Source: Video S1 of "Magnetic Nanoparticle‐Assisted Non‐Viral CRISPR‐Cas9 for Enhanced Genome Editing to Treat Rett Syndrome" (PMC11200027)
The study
The authors use magnetic nanoparticles to deliver CRISPR-Cas9 and donor plasmids into neural progenitor cells made from induced pluripotent stem cells of a male Rett syndrome patient with a MeCP2 nonsense mutation (Q83X). Cells are then differentiated into neurons and compared with unedited ones.

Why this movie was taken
It is a functional test of human neurons, 21 days after differentiation began, loaded with the calcium dye Fluo-4 AM (green, brighter when calcium rises). The donor plasmid also carries an EGFP reporter, so some green could come from it. In the first and last frames an arrow marks a cell labelled 'repaired' RTT-neuron (Q83Q), the authors' name for edited cells; other green objects are unlabelled. Whether other views or unedited cells appear in between is unsure. Methods: 20x objective, one image per 0.5 s for 1 min, movies displayed at 20 Hz; how the file's frames map to real time is unsure. No clock or scale bar is visible.

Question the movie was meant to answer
Does intracellular calcium change over time in these neurons, and how does any activity compare between edited and unedited cells?

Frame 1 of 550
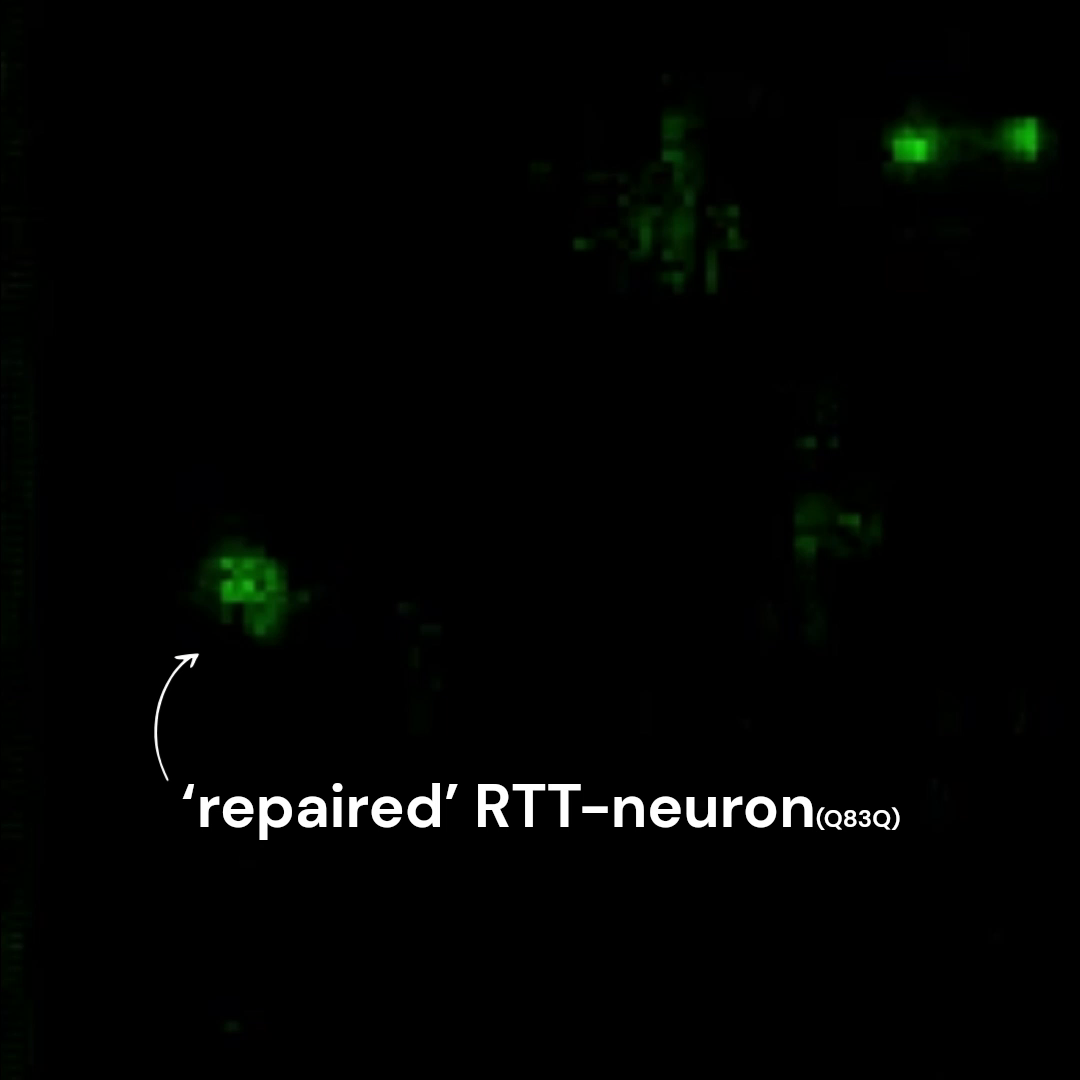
These are human neurons grown from a male Rett patient's reprogrammed cells. MECP2 is X-linked, so he has no second, normal copy, and the Q83X stop codon would cut short MeCP2, a protein that binds methylated DNA and helps set neuronal gene expression. Editing aims to restore glutamine at position 83. A resting neuron holds cytosolic calcium near 100 nM with pumps and exchangers. When it fires, voltage-gated channels admit calcium, with synaptic receptors and internal stores adding more; in other neurons the soma signal typically rises quickly and decays over about a second or longer. Fluo-4 reports this, so the experiment asks whether a three-week-old neuron produces such transients.

At the start, the arrowed 'repaired' neuron has a moderately bright, rounded soma, with no process clearly resolved. Two compact, brighter bodies lie close together elsewhere, and two more diffuse patches are dim; their genotype is unlabelled, so they cannot serve as unedited controls. One frame cannot separate resting calcium from dye loading, or from EGFP, which would add a steady background. The blocky texture within the soma is compression, not calcium microdomains. Only a rise and fall over time would indicate calcium activity.

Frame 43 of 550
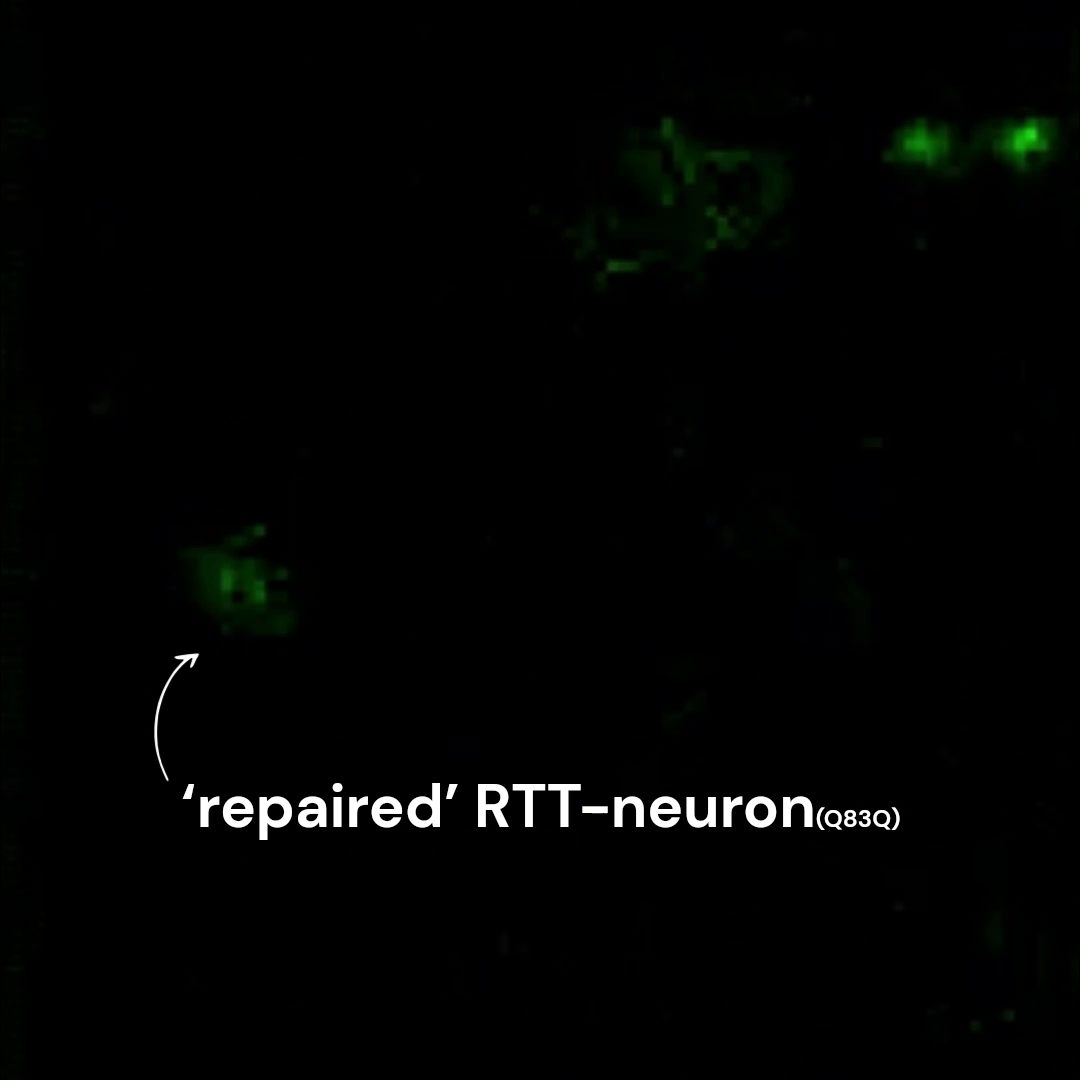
The arrowed 'repaired' neuron is probably clearing calcium left from an event that began before the recording. Its soma signal falls smoothly to roughly half, fastest at first and then levelling off, with no rise beforehand. That is the shape expected when plasma-membrane pumps, sodium-calcium exchange and uptake into the endoplasmic reticulum remove a calcium excess that shrinks as they work, and calcium leaves Fluo-4. The two compact bodies keep nearly all their brightness, so a loss of light across the field cannot explain it, although bleaching or dye leakage could still differ between cells. Stable EGFP would not by itself produce a decline.

The compact bodies only flicker, so they show no sustained response; steady brightness could mean high resting calcium, heavy dye loading, EGFP or dying cells. The diffuse patches change outline too erratically to show activity or process growth, and the dark spot in the arrowed soma is probably coding noise rather than a nucleus. A later rebound in this soma would favour calcium dynamics over bleaching.

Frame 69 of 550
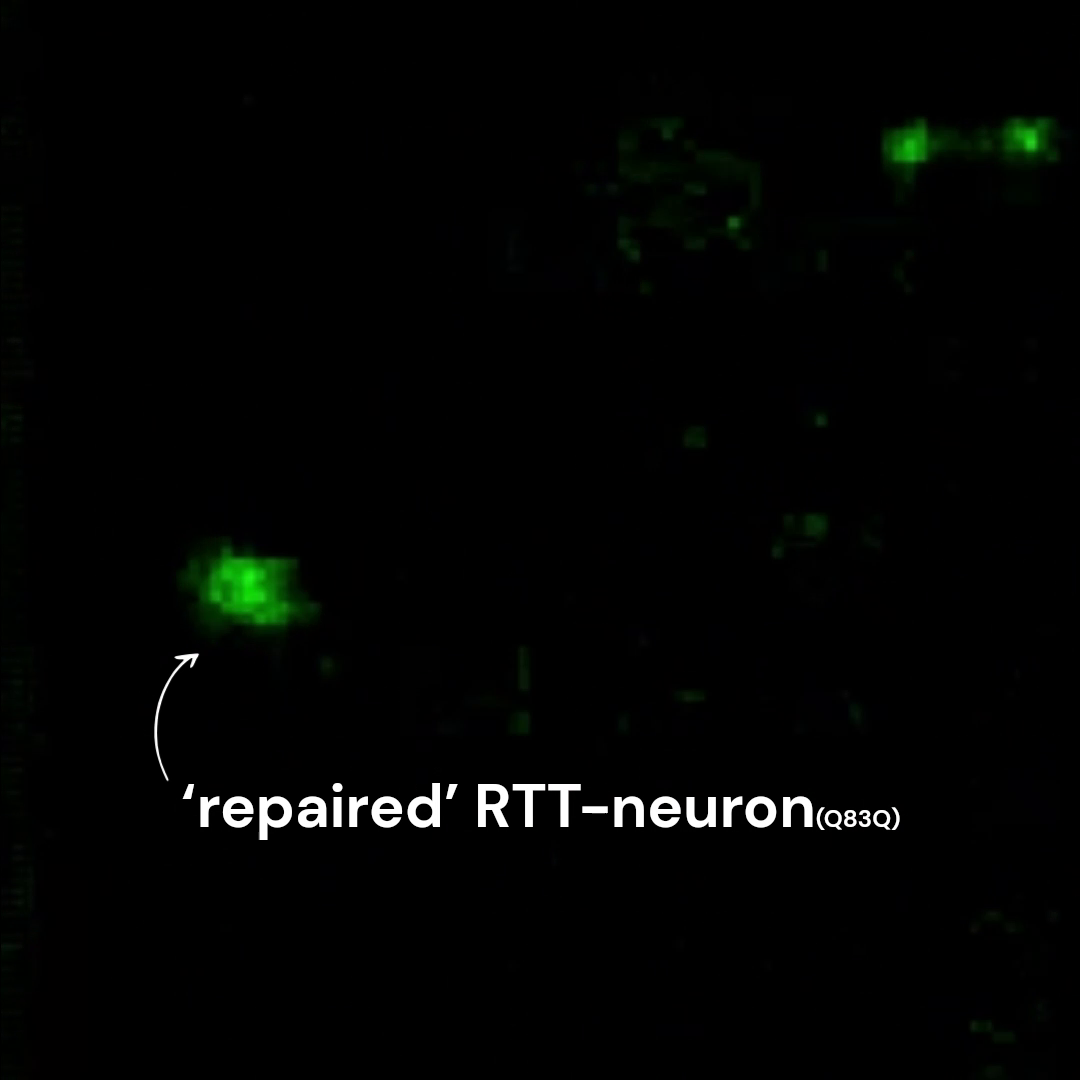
The arrowed 'repaired' neuron now shows its first convincing calcium rise. Its soma stays dim, with only small fluctuations, through most of the interval and then brightens abruptly near the end, well above those fluctuations and across most of the cell body. This is the rebound that bleaching or dye loss cannot explain, and EGFP could not accumulate so fast. The two compact bodies barely change and the diffuse patch gets no brighter, so a field-wide increase in light is unlikely.

The neuron probably depolarised, perhaps firing one or more action potentials, and voltage-gated channels let calcium in faster than pumps and exchangers could remove it. Synaptic input or release from the endoplasmic reticulum could also contribute; Fluo-4 alone cannot separate these sources. A subsequent fall would complete the transient. One active edited cell does not show that repair caused the activity, because no identified unedited neuron is available for comparison.

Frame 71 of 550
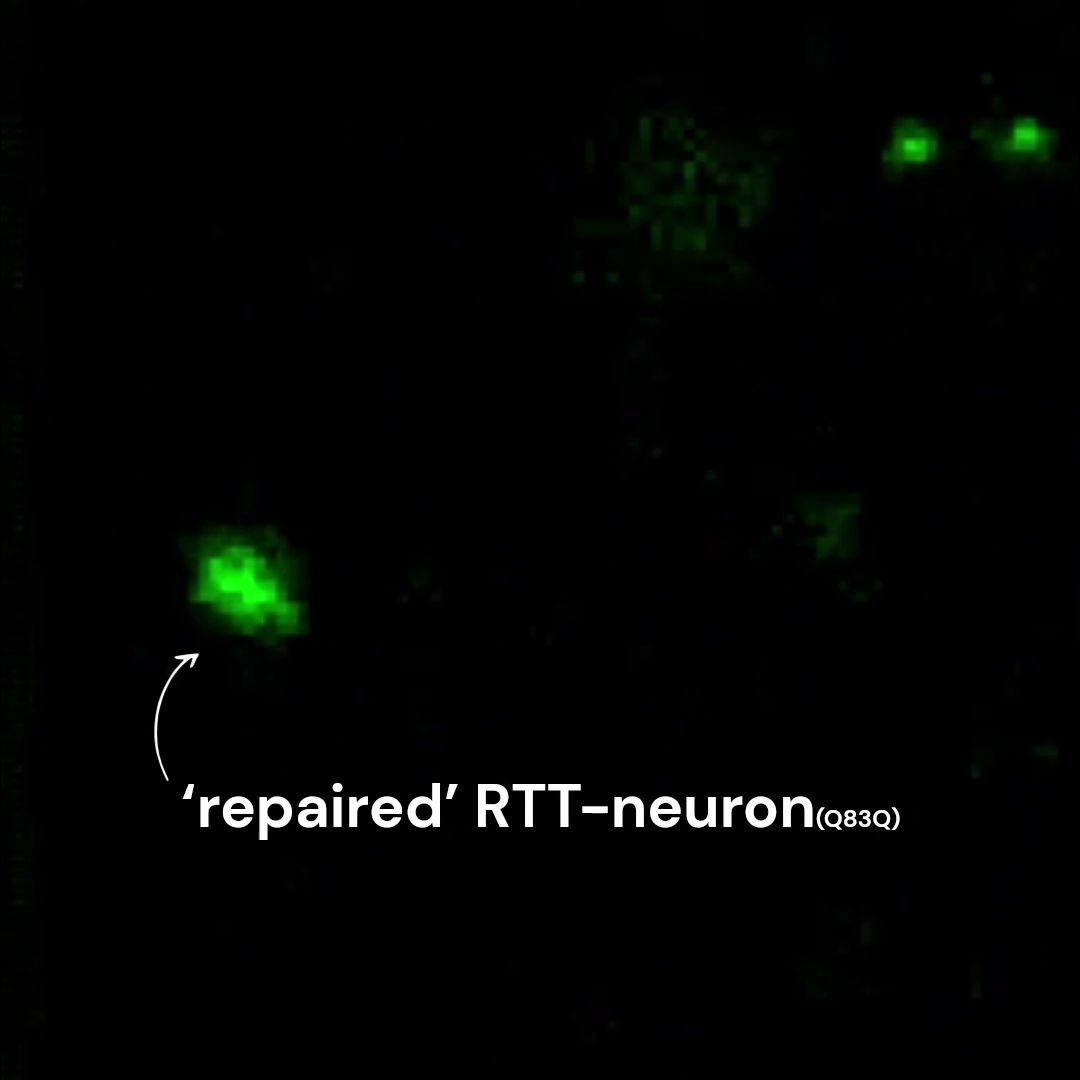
The 'repaired' neuron is still in the rising phase of its calcium transient, or close to its peak. Its soma stays well above the earlier dim level and gains a brighter core over these consecutive frames, so the rise is not a single-frame flicker. Calcium entry or release is therefore still matching or outpacing removal; alternatively, entry has already ended and Fluo-4 is still holding calcium that buffers and pumps have not yet cleared. A short burst of action potentials could produce such stacking, but somatic dye cannot count spikes. The core may be nearing the display limit, so the true peak could be higher.

The compact bodies hold roughly steady, which keeps the response specific to this soma. The faint patches change only within their usual flicker, giving no sign of synchronous network firing. The shifting bright core is too blocky to be read as an intracellular calcium wave. Decay has not begun.

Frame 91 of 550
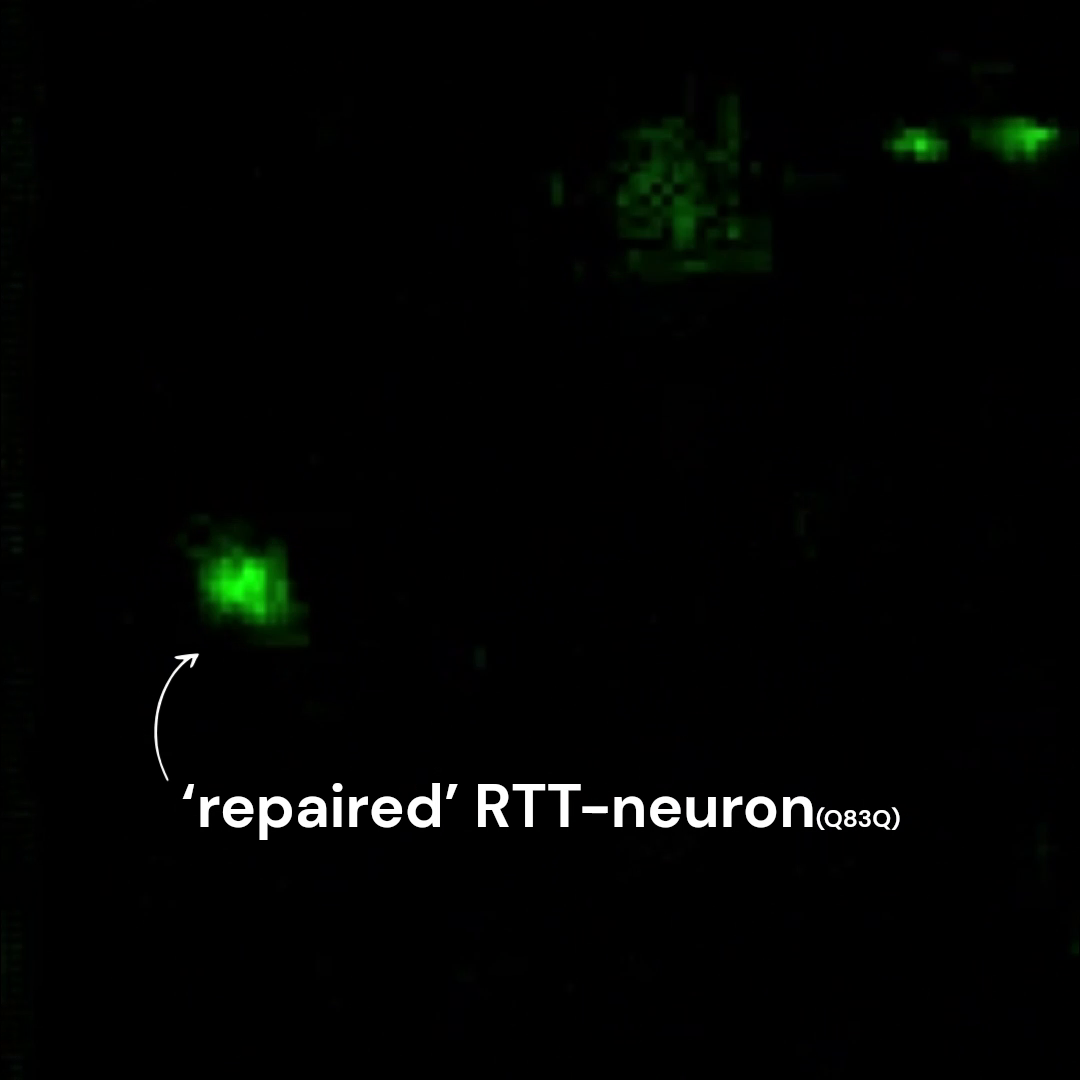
The 'repaired' neuron reaches its calcium peak and has already begun to clear the load. Its soma holds a flat top for about ten frames, with a near-saturated core, and then dims steadily over the second half of the interval, losing roughly a fifth of the rise by frame 91 as the saturated core shrinks. The decline persists across successive frames, so it exceeds the usual flicker.

Influx or store release has therefore fallen behind extrusion and uptake soon after the peak. The brief flat top could mean that entry continued for a moment, but saturation in the core would also flatten it and could hide smaller peaks. Calcium binding to Fluo-4 itself probably slows the fall. If the file spans the one-minute recording once, this interval lasts roughly 2 s; every frame carries a fresh image, though, which does not fit one image per half second for a minute, so the true clock is uncertain.

The compact bodies and faint patches show no matching change, so coordinated network activity remains unsupported.

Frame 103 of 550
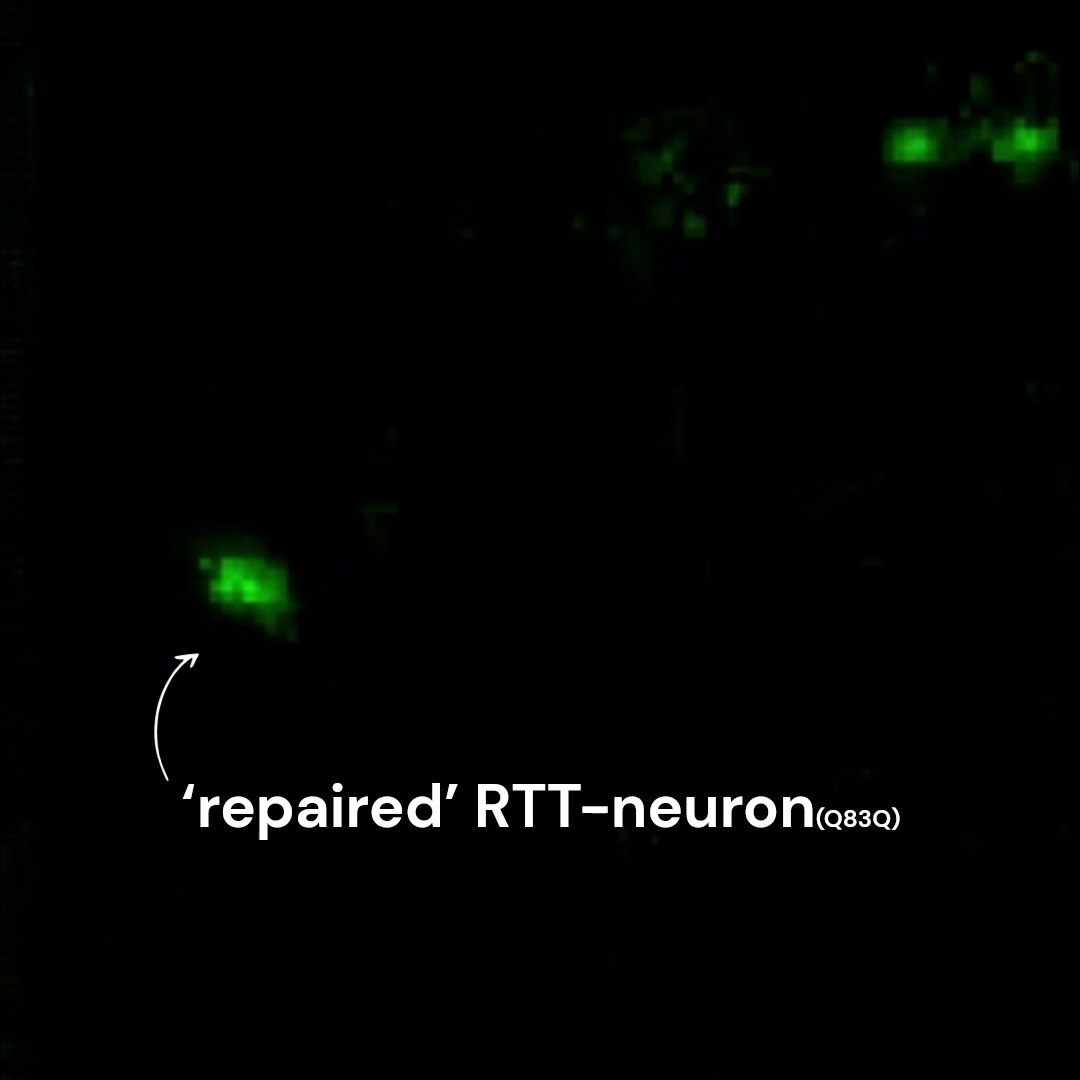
The 'repaired' neuron goes on clearing its first calcium load at a steady pace. Its soma dims through the whole interval, continuing the fall that began in the last one, and by its end about three-fifths of the rise remains. The core loses its near-saturated brightness and the lit area shrinks as the margins drop below visibility. One brighter frame near the end is immediately reversed and is flicker, not renewed entry.

The abrupt rise followed by a slow, continuous fall fits a brief input, such as a short burst of firing or a puff of store release, after which pumps, sodium-calcium exchange and endoplasmic reticulum uptake outpace entry. Calcium unbinding from cytosolic buffers and Fluo-4 would slow the decline. Nothing in the trace requires prolonged depolarisation.

The compact bodies stay bright and the diffuse patch only flickers, so a general loss of light is too small to explain the fall, and no coordinated network event is evident.

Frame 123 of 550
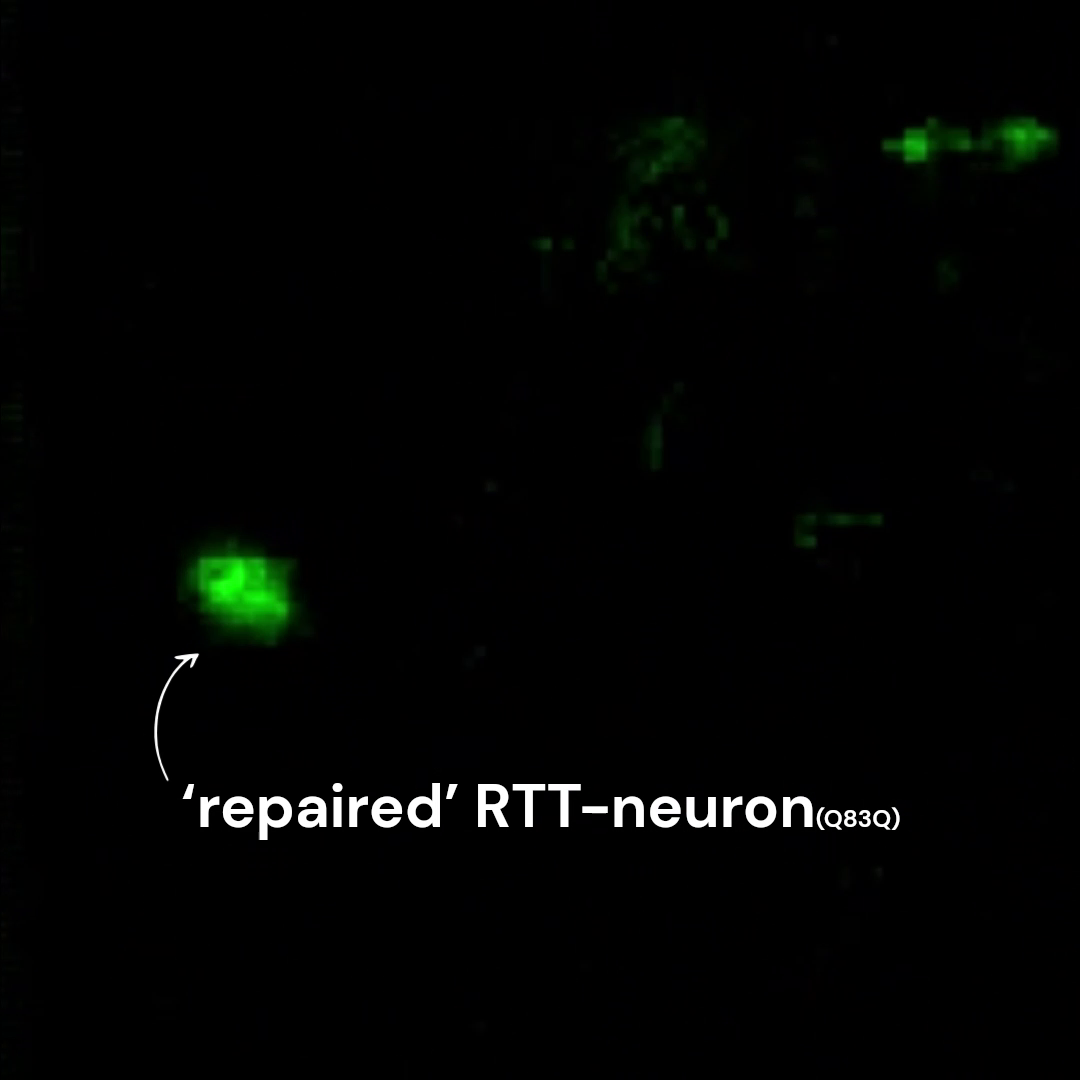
The 'repaired' neuron receives a second calcium load before it has cleared the first. Its soma keeps falling slowly for most of the interval, down to a level still well above the dim state before the first rise, with a little under half of that rise left. It then brightens abruptly in the last two frames, across most of the cell body.

Renewed firing or depolarisation could have reopened voltage-gated channels while pumps and exchangers were still removing calcium, so the new rise starts from a raised level. Calcium release from the endoplasmic reticulum could look the same. Dye loss or bleaching cannot produce this increase, and EGFP could not accumulate so quickly. If the file spans the minute once, the two rises are about 6 s apart. The new one still needs to persist to be distinguished from flicker.

The compact bodies show no matching increase, so the change appears specific to this neuron rather than network-wide.

